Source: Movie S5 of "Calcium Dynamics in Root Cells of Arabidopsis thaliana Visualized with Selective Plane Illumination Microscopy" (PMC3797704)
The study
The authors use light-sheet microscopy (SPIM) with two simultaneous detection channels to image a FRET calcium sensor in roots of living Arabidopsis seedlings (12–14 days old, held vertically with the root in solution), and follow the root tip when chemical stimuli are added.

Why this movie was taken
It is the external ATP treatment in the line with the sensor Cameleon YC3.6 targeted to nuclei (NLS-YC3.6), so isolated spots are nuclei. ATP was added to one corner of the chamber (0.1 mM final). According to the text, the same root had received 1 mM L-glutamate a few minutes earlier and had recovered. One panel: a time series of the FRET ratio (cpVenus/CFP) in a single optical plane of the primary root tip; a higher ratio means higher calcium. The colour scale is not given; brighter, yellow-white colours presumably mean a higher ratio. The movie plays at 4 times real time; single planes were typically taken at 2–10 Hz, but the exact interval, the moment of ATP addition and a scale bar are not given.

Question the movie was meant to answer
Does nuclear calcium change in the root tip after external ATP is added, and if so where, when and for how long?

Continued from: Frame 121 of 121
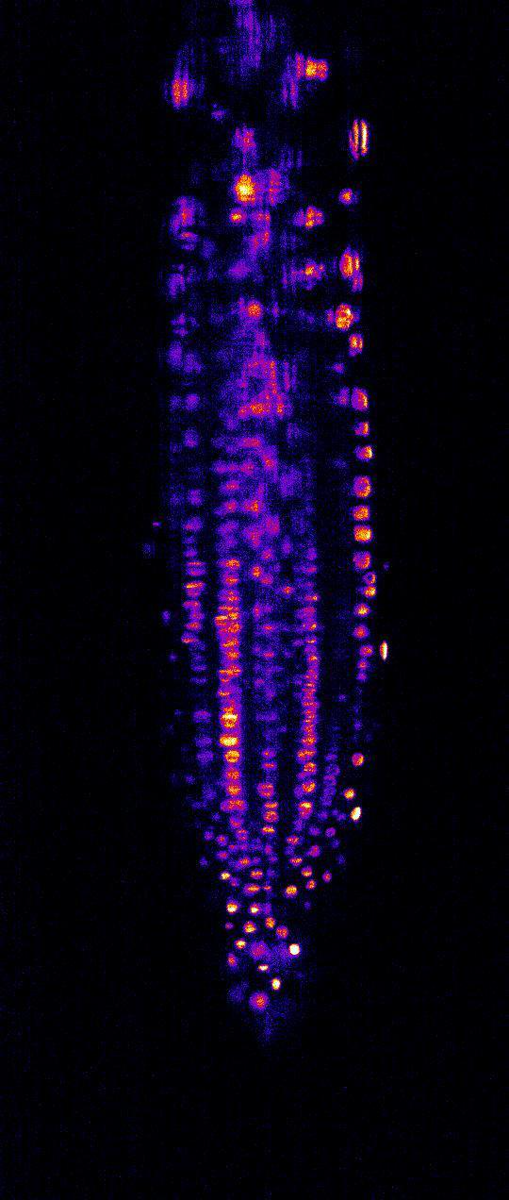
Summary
The root tip answers external ATP by raising nuclear calcium layer by layer, with exposed cells first. The real interval is not given, so times are in frames. The whole root jolts sideways at frame 11 and springs back, probably as ATP is added, yet nuclei stay at baseline until about frame 29. Root cap and apical nuclei rise from about frame 30, lateral root cap and probable epidermal nuclei from about 33–38. By frame 46 both flanks and the rootward inner files, probably cortex or endodermis, are rising. The first epidermal cells recover by frame 57; inner files peak near frames 65–67, and most stele nuclei around the start of elongation near 87–98. From about frames 80 to 110 both epidermal flanks rise again, more weakly, and the brighter one then falls. By frame 121 the brighter epidermis is close to its starting level, but inner files and stele remain raised and are still falling.

In other work ATP binds DORN1 and opens calcium entry, mostly from outside the cell, and the plasma membrane pumps ACA8 and ACA10 help end the signal (PMC6943698). Here, entry probably outpaces removal first outside, then inside. ATP diffusing through walls or a signal relayed between cells could set this order.

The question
Yes: nuclear calcium rises in the root tip. Frames 1 and 27 give the baseline, frame 38 shows the first rise in cap, apex and outer cells, frames 46–57 its inward spread, frame 87 the late stele phase and frame 102 the second epidermal rise. The brighter epidermis largely recovers about 80 frames after its onset, second rise included, but at frame 121 the inner files keep almost half of their rise, so full duration is not captured.

The answer is therefore partial: clear on whether and where, relative only on when. Saturation may hide cap kinetics, and without a mock addition, attribution to ATP, though likely, is not proven. The quiet stretch after the jolt argues against touch. One optical plane also leaves most of the root unseen.

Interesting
First, the epidermis rises twice, the second time by roughly a quarter of the first on both flanks, while the inner files beside it fall. The same root shows no comparable second rise after glutamate. Oscillating entry, lingering ATP or release from stores could cause it. I am confident of the pattern but not the cause. Adding apyrase between the two rises, or blocking calcium entry then, would help separate these.

Second, a few large stele nuclei lose 15–20% of their signal by about frame 58, then brighten well above where they began. The dip is small beside the later rise. It could be a real calcium decrease or a small change of focus; confidence is low. Volume imaging with separate CFP and cpVenus traces, which should move oppositely for calcium, would test it.

Third, part of the brighter epidermal file lagged at frame 38, although cells on either side of it had risen, then caught up by frame 46. Cells may differ in receptor level or ATP exposure. I am confident of the delay. Adding ATP with a tracer dye from the opposite side, and comparing with DORN1 reporter levels, would distinguish them.

